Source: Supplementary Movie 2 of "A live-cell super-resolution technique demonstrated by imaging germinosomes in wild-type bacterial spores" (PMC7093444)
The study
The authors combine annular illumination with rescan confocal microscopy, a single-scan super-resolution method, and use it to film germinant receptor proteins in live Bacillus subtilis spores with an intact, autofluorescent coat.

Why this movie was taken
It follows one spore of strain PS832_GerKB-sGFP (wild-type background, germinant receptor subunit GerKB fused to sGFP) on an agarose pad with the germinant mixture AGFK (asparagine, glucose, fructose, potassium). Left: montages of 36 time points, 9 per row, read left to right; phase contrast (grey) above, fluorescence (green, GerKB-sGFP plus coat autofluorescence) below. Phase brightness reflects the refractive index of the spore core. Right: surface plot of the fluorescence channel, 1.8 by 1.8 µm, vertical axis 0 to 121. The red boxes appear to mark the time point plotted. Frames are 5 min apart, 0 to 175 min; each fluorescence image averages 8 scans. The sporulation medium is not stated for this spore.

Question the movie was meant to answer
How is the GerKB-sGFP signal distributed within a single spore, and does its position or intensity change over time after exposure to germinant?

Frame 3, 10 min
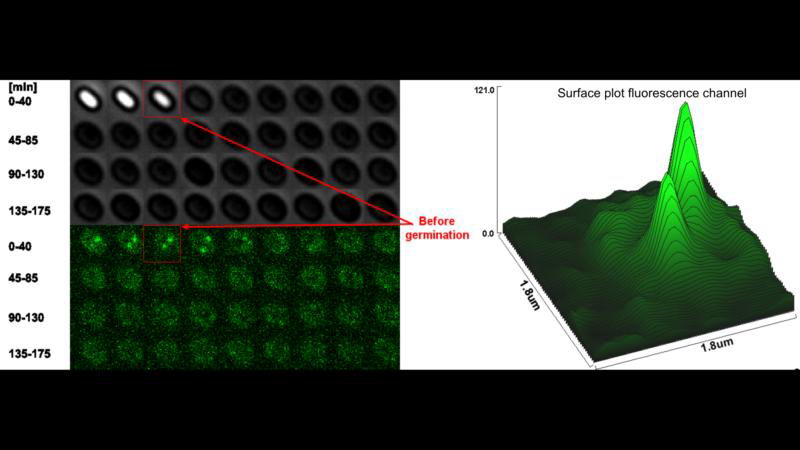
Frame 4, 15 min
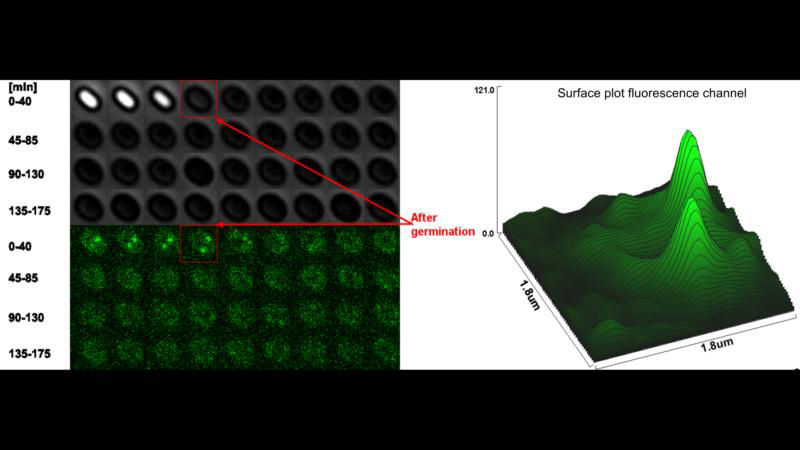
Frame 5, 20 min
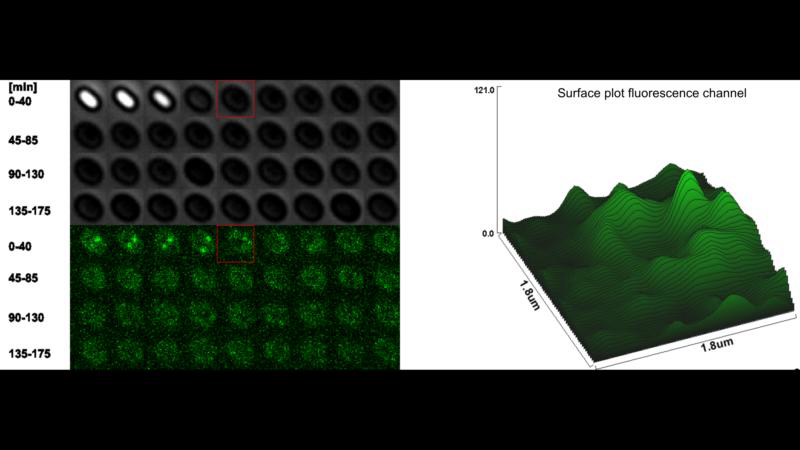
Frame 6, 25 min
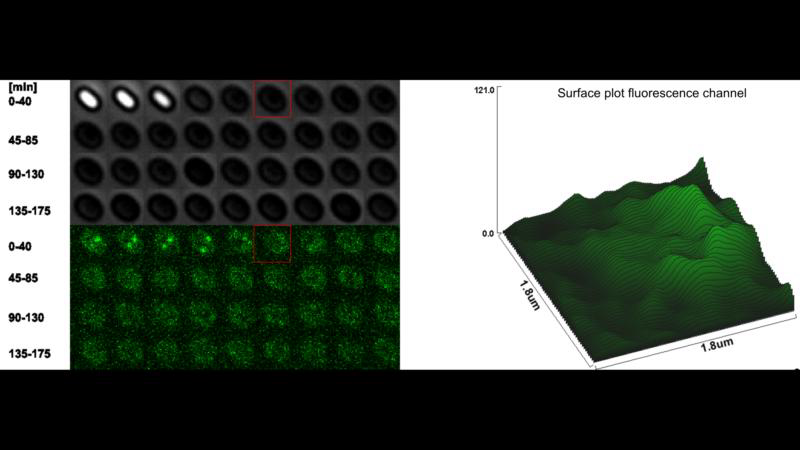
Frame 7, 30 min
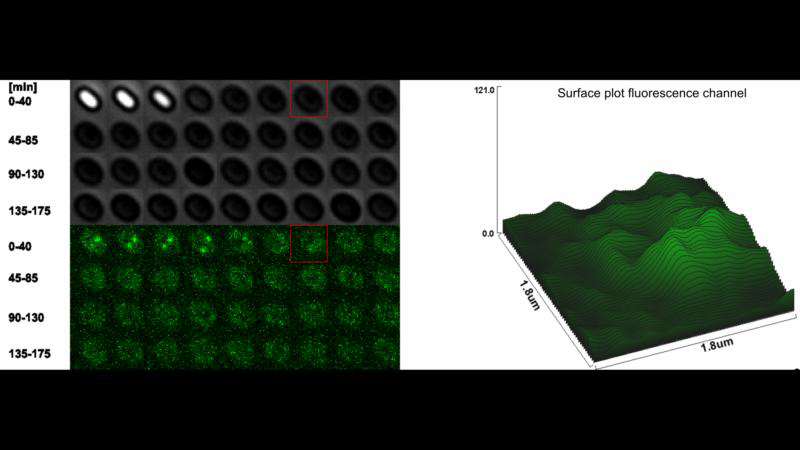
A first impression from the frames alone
Receptor clusters outlive the main refractility drop and break up during the grey-to-black step. Seen: at 15 min the core has gone from bright to grey, yet two steep GerKB-sGFP peaks remain. At 20 min the core is almost black and only one weaker peak is left; at 25 min a broad remnant stays at its site. Established: in single spores most of the refractility fall follows CaDPA release, and the last part follows cortex digestion and full swelling. Inference: cluster breakup may need cortex digestion, membrane expansion or lipid mobilisation, not commitment or CaDPA loss. The authors label 15 min 'after germination', which hides this two-step order. One spore at 5 min sampling cannot show cause.

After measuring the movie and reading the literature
Receptor clusters briefly outlast the spore's brightness drop
In one germinating spore, two bright spots of a nutrient-sensor protein were still intact just after the spore had lost most of its brightness and then faded over about 5 to 20 minutes, a delay the authors already report for many spores.

When a Bacillus subtilis spore germinates it releases calcium dipicolinate (CaDPA), takes up water, digests its cortex and swells, turning from phase bright to phase dark. Do clusters of the receptor subunit GerKB break up with the fast part of this change, or later?

The tests that would answer the causal part cannot be run here: fast sampling, many aligned spores, and spores lacking the cortex-lytic enzymes CwlJ and SleB. This movie is one spore at 5 min intervals. The only other movie has no germination event.

The first half of the observation holds. Core grey level falls from 207 at 10 min to 31 at 15 min and 7.3 at 20 min, against a later 7.6 ± 3.2. The 15 min core is a genuine intermediate, about 89% of the way down. Two steep clusters are present then; none of 28 late frames has peaks as high.

The second half needs correction. At 20 min two lumps, not one, exceed all 28 late frames, the second at a new place. About 60% of the cluster excess goes in the grey-to-black interval, but the rest lasts to about 30 min, after the core has reached its floor. Whether the signal spreads or is lost cannot be decided: spot loss (about 3,000) and whole-spore loss (about 2,500, noise about 1,900) are similar. Bleaching is too slow, and the dormant control spore in Fig. S5 keeps its spot.

Other measurements also count against a tight link. Most visible widening is done by 15 min with the clusters intact. The Fig. 4 spore loses much of its spot before darkening, yet keeps a weak one while dark. The Fig. 6 averages decay over 20-30 min, though averaging may hide sharp events. Each fluorescence tile averages eight scans while phase is one snapshot, so order is uncertain by up to a frame.

The authors report the main point: most spots 'persisted for several min beyond the completion of spore germination'. They define germination as the 50% drop, so their label is consistent. Their later paper says the germinosome gradually disperses; some B. cereus foci also outlast the transition. The two-part intensity fall is known from single spores.

Verdict: persistence is real in this spore and already in the paper. A dependence on cortex digestion, swelling or lipids remains an untested idea, and the timing evidence for it is weak.

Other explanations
1. Timing offset between channels. One phase snapshot per 5 min; each fluorescence tile averages 8 scans in that interval. FOR: the order is uncertain by up to about 5 min. AGAINST: spots are farther apart at 15 min (435 to 608 nm), as expected after widening; Fig. 6 shows signal well after t = 0. About 15-20% that it explains the delay in this spore.

2. Loss of signal rather than spreading (proteolysis, quenching, environment of sGFP). FOR: whole-spore loss about equals spot loss from 15 to 20 min within noise. On the S6 blot the GerKB-sGFP band looks fainter at 15 min, but so do the nonspecific bands in that lane, and it is visible again at 30 and 60 min (by eye), so the blot shows no clear loss. About 30% as a major contributor; dispersal not excluded.

3. Spots leaving focus. FOR: mechanical objective switching and large drift. AGAINST: no comparable pair returns in any of the 28 frames from 40 min on. About 7%.

4. Bleaching. AGAINST: late decline 1.4% per 5 min; the dormant spore in Fig. S5 keeps its spot for 175 min, which is also the negative control: no refractility drop, no spot loss. About 2%.

5. Motion blur in the 8-scan average. FOR: spots move between frames. It could smear the 20 min frame but not explain the later absence. About 10% as a contributor.

6. Fall of the scaffold GerD. Less GerD is recovered in membrane fractions after germination (abstract). Fits the order without a cortex step; not testable here.

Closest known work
NEAREST, opened: PMC7093444 (source). Same fusion, germinant and order (spots outlast the phase transition, then drop). Left as new: only the grey-versus-black timing in 1 spore, which the data do not establish.

PMC8943000 (opened): same group, B. subtilis with AGFK. Restates that GerKB spots peak around the half-drop and then disperse in a short window; germinosome 'gradually disperses' in place. Attributes the brightness fall to CaDPA release then cortex hydrolysis. Differs: films SpoVAEa and membrane dyes; the passages read describe no cortex-enzyme mutants.

PMC9241617 (opened): B. cereus, 10 min sampling. GerR-GerD FRET foci can be lost soon after the phase transition, but some GerR and GerD foci persist. Differs: species, plasmid expression, germinant.

PMC3772816 (opened): two-part intensity fall in single Geobacillus spores; no receptor imaging.

PMC3994143 (opened): GerD, GerAC and GerKC recovered in membrane fractions fall during germination; no imaging.

PMC13167987 (opened): GerAB mutants and germinosome stability; passages found do not treat dispersal timing.

Troiano et al. 2015 J Bacteriol: not found by search, not opened; cited as ref. 15 of PMC8943000. From memory only, a lead: foci retained in most spores at 30 min, dispersed in most at 1 h.

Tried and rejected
Withdrawn: my earlier claim that most cluster light was redistributed within the spore; aperture photometry with a noise estimate cannot separate spread from loss. Rejected: 'only one peak at 20 min' (two exceed all 28 late frames). Duplicate or spliced tiles: none. Clipping: none in fluorescence, present in phase. Bleaching: too slow. Focus: late core brightness and late spot maximum correlate only weakly (r = -0.36). A core-ring profile to size the core failed once it was dark, so only the outer outline was used; it includes phase halo. Figure files were not available to scripts, so Fig. 4, Fig. 6 and S6 are read by eye.

